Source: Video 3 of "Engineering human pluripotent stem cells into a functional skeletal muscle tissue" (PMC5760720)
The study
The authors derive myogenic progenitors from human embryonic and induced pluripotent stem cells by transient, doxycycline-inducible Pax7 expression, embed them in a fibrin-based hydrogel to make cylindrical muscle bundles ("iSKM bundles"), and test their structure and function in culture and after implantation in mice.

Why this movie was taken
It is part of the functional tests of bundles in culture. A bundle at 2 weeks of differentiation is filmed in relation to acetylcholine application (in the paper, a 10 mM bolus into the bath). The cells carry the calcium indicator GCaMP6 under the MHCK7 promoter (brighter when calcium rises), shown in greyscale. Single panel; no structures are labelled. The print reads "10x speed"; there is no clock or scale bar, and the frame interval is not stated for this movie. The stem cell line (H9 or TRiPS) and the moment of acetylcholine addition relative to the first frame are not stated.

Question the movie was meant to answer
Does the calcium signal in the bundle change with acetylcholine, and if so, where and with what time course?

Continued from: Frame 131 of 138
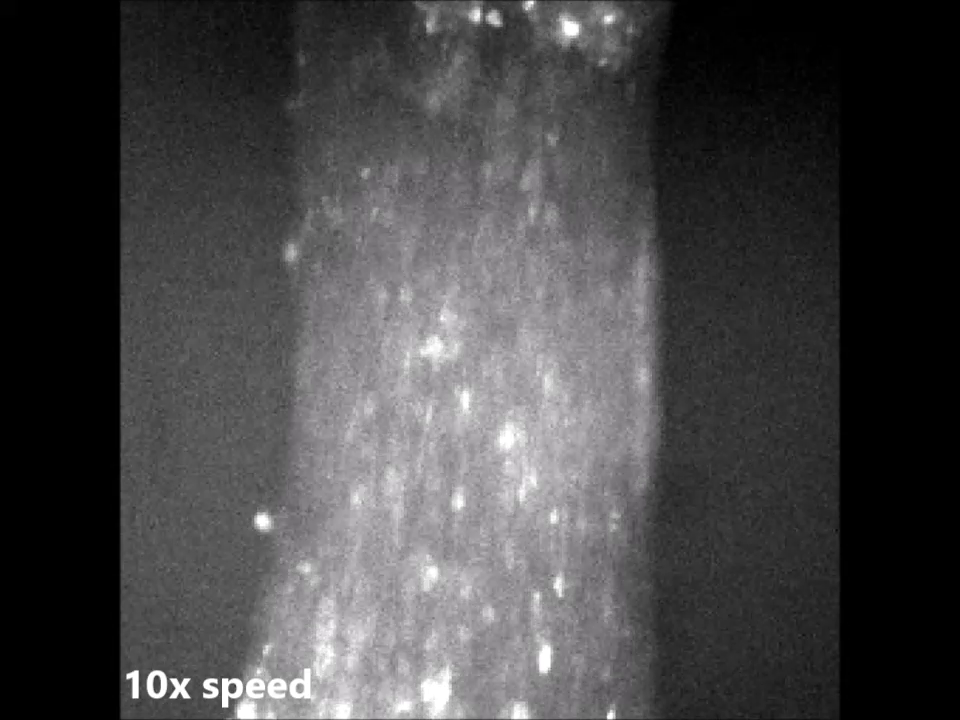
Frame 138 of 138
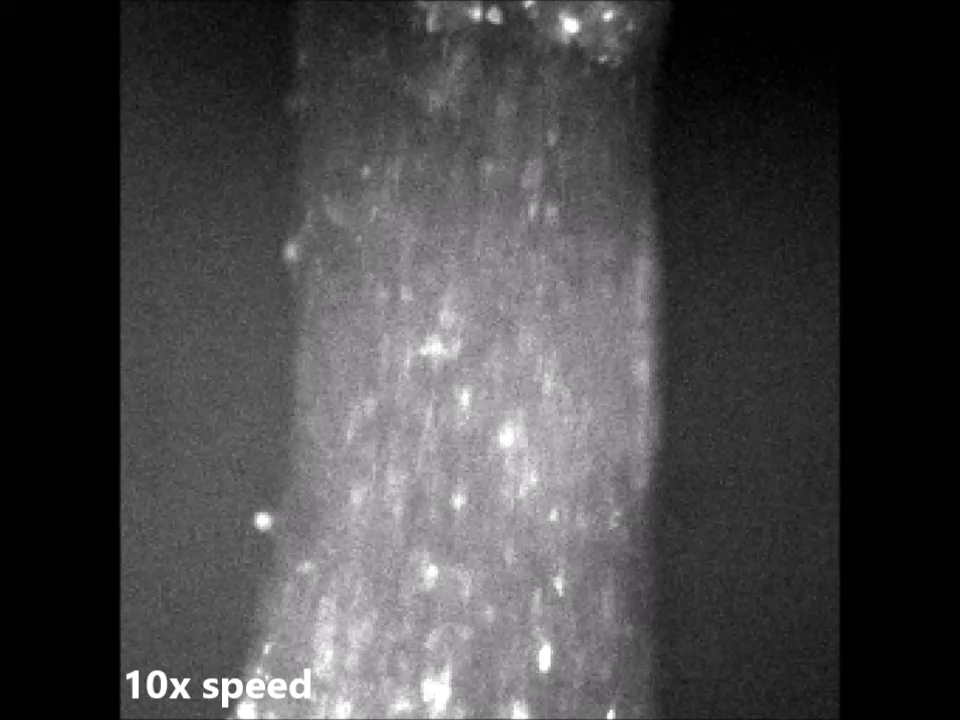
The myotubes are in the last part of their recovery, and little changes. Any further fall in the diffuse GCaMP6 signal is hardly larger than the flicker between neighbouring frames, and no fibre relights. The bundle still glows a little over a quarter brighter than at the start, so calcium release and uptake may be settling at a raised level, or the tail is simply slow. The compact bright cells persist. Spacing in the early-active region is essentially unchanged and back within about 1% of its starting value. The late-responding cells creep only slightly, and their stretch is still roughly 4–9% shorter than at the start, which could be residual tension or slow recoil of fibrin and muscle.

Across the movie, calcium rises within a few frames, starting at the flanks and then filling the core and late-responding zone, and falls over most of the remaining frames, with shortening and relaxation accompanying it. This fits working acetylcholine receptors coupled to calcium release and contraction. Without a visible addition, a receptor blocker or a second dose, however, the movie alone cannot prove that acetylcholine was the trigger or explain why the response ended.

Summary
Human myotubes held in fibrin switch from near-resting calcium to strong release, contract, and slowly recover. Acetylcholine would normally open nicotinic receptors, depolarizing the membrane and triggering sarcoplasmic reticulum release; SERCA then takes calcium back up. The movie shows only GCaMP6 and movement, and without a clock, times are frame numbers.

Calcium is low in frames 1–2 and rises from frame 3, first in flank patches. By frames 8–12 these patches merge across the core and saturate. Edge landmarks in the active region lie about 11% closer at frame 12 than at frame 1, and the bundle is wider. Recruitment toward the quieter end, including a late band of cells, continues to about frames 30–48. From about frame 30 the flanks recover first. The core opens into axial streaks by frame 62 and loses solid saturation by 77. The early-active region lengthens first; the stretch next to the late band lengthens only after about frame 77. A slow tail follows from frame 95 to 138. At the end the early-active region is within about 1% of its starting spacing, but the late-responding stretch is still roughly 4–9% short and the bundle a little over a quarter brighter than at the start.

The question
The calcium signal clearly changes, but the movie only partly answers the question. If acetylcholine arrived around frames 2–3, the myotubes respond with one large, prolonged transient: flank onset by 3–5, broad saturation by 8–12, recovery beginning around 30, and slow decline through 62, 95 and 138, incomplete at the end. The response starts at the flanks toward one end, fills the core, and reaches the opposite end late and unevenly; weaker illumination there exaggerates the difference. Contraction and relaxation accompany it. The addition is not visible, there is no vehicle or receptor blocker, saturation hides the peak, and real durations are unknown, so cause, amplitude and seconds cannot be established. In related bundles from primary human muscle, the receptor blocker tubocurarine cut the calcium response to acetylcholine (PMC4337710), which makes that cause likely here.

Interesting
Outer myotubes both start and recover first. In another bundle of this study, electrical pulses brighten flank and core in the same frames, and both fall together relative to rest. Here the flanks lead at onset and lie nearer their own resting level at frame 77 than the core does, so stacked light alone is an unlikely explanation. Slow acetylcholine penetration followed by desensitization or Cav1.1 inactivation would fit; I am fairly sure of the order, less of the cause. Unsaturated optical sectioning and a labelled tracer added with the acetylcholine would test it.

Part of the late band matches a cell cluster already visible at frame 1, and it outlasts neighbouring tissue in calcium and probably in tension. It may contain less mature cells with different receptors or weaker calcium clearance. The match is likely; the explanation is a guess. Staining the same bundle for nicotinic receptors, SERCA, myosin and nuclei would test it.

More compact cells stand out at frame 138 than at frame 1. Some may retain raised calcium, through overload or poor pumping, although movement and focus could contribute. I am fairly sure of the difference. A ratiometric calcium dye, a viability dye and a lower acetylcholine dose would show whether they are stressed, and whether they recover.

